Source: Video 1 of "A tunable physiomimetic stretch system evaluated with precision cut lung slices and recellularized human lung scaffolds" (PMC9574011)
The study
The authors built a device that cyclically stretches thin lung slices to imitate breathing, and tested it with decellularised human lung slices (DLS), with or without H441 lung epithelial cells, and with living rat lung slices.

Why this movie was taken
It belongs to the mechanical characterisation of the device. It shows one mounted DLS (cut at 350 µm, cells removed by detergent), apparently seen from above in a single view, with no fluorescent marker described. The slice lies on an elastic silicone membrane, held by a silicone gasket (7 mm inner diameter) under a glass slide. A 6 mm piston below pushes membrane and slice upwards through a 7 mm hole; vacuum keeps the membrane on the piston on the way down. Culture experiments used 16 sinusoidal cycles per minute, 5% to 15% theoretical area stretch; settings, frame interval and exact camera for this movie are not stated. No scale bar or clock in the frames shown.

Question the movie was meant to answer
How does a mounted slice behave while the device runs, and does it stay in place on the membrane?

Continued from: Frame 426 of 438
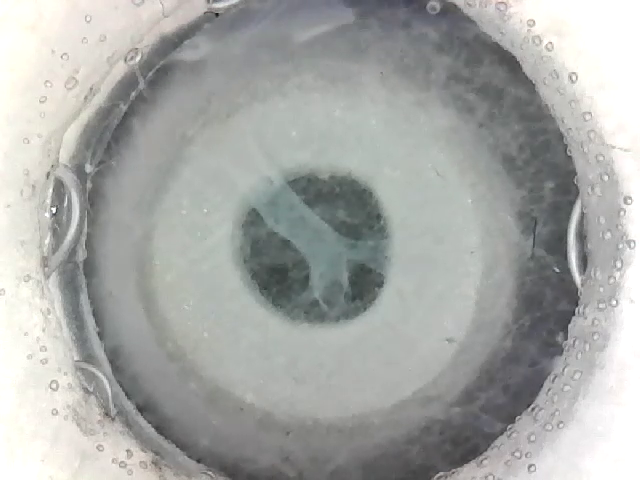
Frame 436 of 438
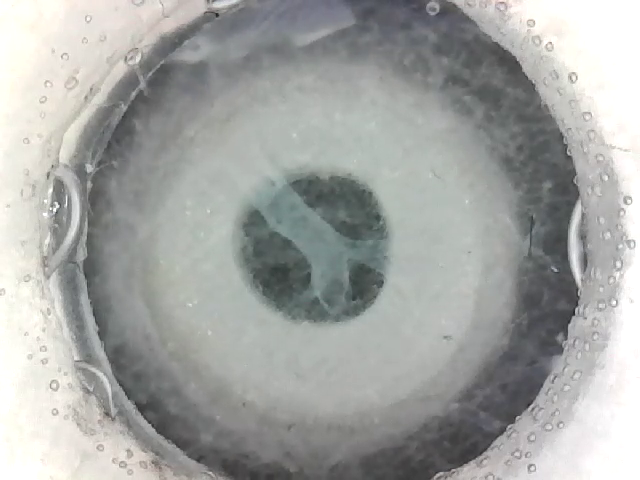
The matrix continues its fourth recoil, shortening smoothly toward the centre with the membrane. Marks on the septa over the piston move inward by about 2 to 3% of their distance from the centre and the dark line nearer the rim by a little under 2%, while the fleck beside the gasket moves less. The tract's branch point and the over-piston septa end within about half a percent of the places they held at earlier low points. The piston opening also looks about 0.6% smaller, so a minor part of this motion could be magnification falling as the slice drops.

On the early-contact side, the dark margin spreads inward and septal mesh and pale strands emerge there progressively, while the knot anchoring them at the rim hardly moves. The piston is therefore probably withdrawing in its usual tilted order.

No slack fold, tear or sideways slip is visible, so the matrix has followed the membrane down a fourth time almost to rest. Longer-term attachment remains untested.

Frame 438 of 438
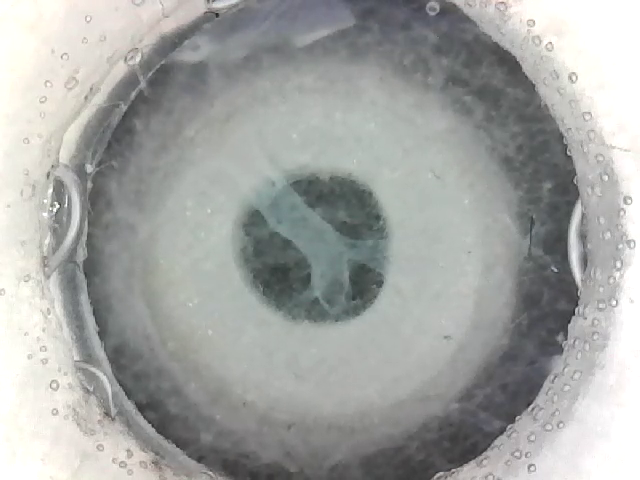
The matrix barely moves over these last two frames, because the fourth recoil is slowing toward its low point. Bright flecks and dark marks over the piston shift inward by a fraction of a percent at most, close to the measurement limit, while the tract's branch point and the rim knot stay fixed. On the early-contact side, the septa gain a little more contrast as their backdrop darkens, so the piston is probably still withdrawing.

The movie ends just as the matrix nears rest. Marks over the piston lie within about 0.3% of their first positions, so it shows four stretches, three complete returns and a fourth that is almost complete, without the rest itself. Across them, the cell-free matrix extends and shortens passively with the membrane, with no visible slip, fold, tear or accumulated drift, which answers the attachment question for these few cycles. The probable tilt remains a caveat: local strain may differ from the theoretical average. Tissue stiffness, fibre-level damage and fatigue over hours of culture cannot be judged here.

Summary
The slice is human lung matrix without cells, so all its movement is passive. As the piston probably domes the membrane, the septal mesh is pulled radially outward. It shortens again as the piston withdraws, through elastic recoil, the membrane's pull, or both. The first frames lie at the bottom of a stroke. Broad peaks are centred near frames 53, 165, 277 and 389. Between strokes the matrix rests almost still for roughly a tenth of the cycle, near frames 103–114, 214–227 and 326–338, then is loaded rather abruptly; the movie ends as the next rest approaches. The period is about 112 frames, or 3.7 s (16 cycles per minute) only if the camera ran at 30 frames per second, which is a guess.

At each peak, marks over the piston lie about 6.5% farther from the centre than at frame 1 and a dark line nearer the rim about 5%. If the stretch over the piston is even, that is roughly 12 to 13% in area. The opening enlarges only about 1%, early in each stroke, so magnification explains little of this. By frame 438 the marks are back within about 0.3%. The branching tract, probably an airway or vessel wall, keeps its place to within a small, reversible shift, and no tear appears.

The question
The slice extends and shortens smoothly with each stroke and appears to stay in place. Loading (frames 1–43, 132–149, 242–257, 352–367) and recoil (85–94, 197–206, 310–319, 422–438) repeat without slack folds or accumulated drift; one larger step at frames 425–426 follows a near-repeated frame and is probably uneven frame timing. The rests within frames 94–132, 206–242 and 319–352 show return to within about 0.2% three times, and frame 438 closely resembles frame 1. Rim strands keep their anchorage.

The movie answers clearly for behaviour over four strokes, but only partly for attachment. The membrane carries no visible marks of its own, so slip that reverses each cycle could be missed. Long-term attachment is untested.

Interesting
First, displacement varies with position: at the peak, marks over the piston move about 6.5%, marks just outside the bright ring on one side 8 to 9%, the line 5% and a fleck beside the gasket 2%. Stretch may therefore concentrate near the piston edge, and seeded cells might feel different strains by position. I am fairly sure of the displacement pattern, but not of local strain, because the rim slopes and few marks lie at the edge. Three-dimensional digital image correlation with beads on matrix and membrane would test this.

Second, loading and release are one-sided. The dark line tilts by about 4 degrees at every peak and straightens on recoil, and early in each release the septa on the early-contact side trail the others (frames 85, 197, 310, 422). Both could reflect the probable piston tilt, seen as one-sided loss of the dark backdrop; the opening also shifts slightly sideways at the peak. Uneven septal stiffness could contribute. I am confident that the pattern repeats, but less so of its cause. Remounting the slice rotated, or imaging a bare membrane, would separate them.

Third, the tract crosses the centre with no visible gap from its septa. If its wall is stiffer, strain could concentrate at that junction and influence cells there. This is a guess, since central displacements are too small to measure. Strain mapping at higher magnification, collagen and elastin imaging, and local indentation could test it.

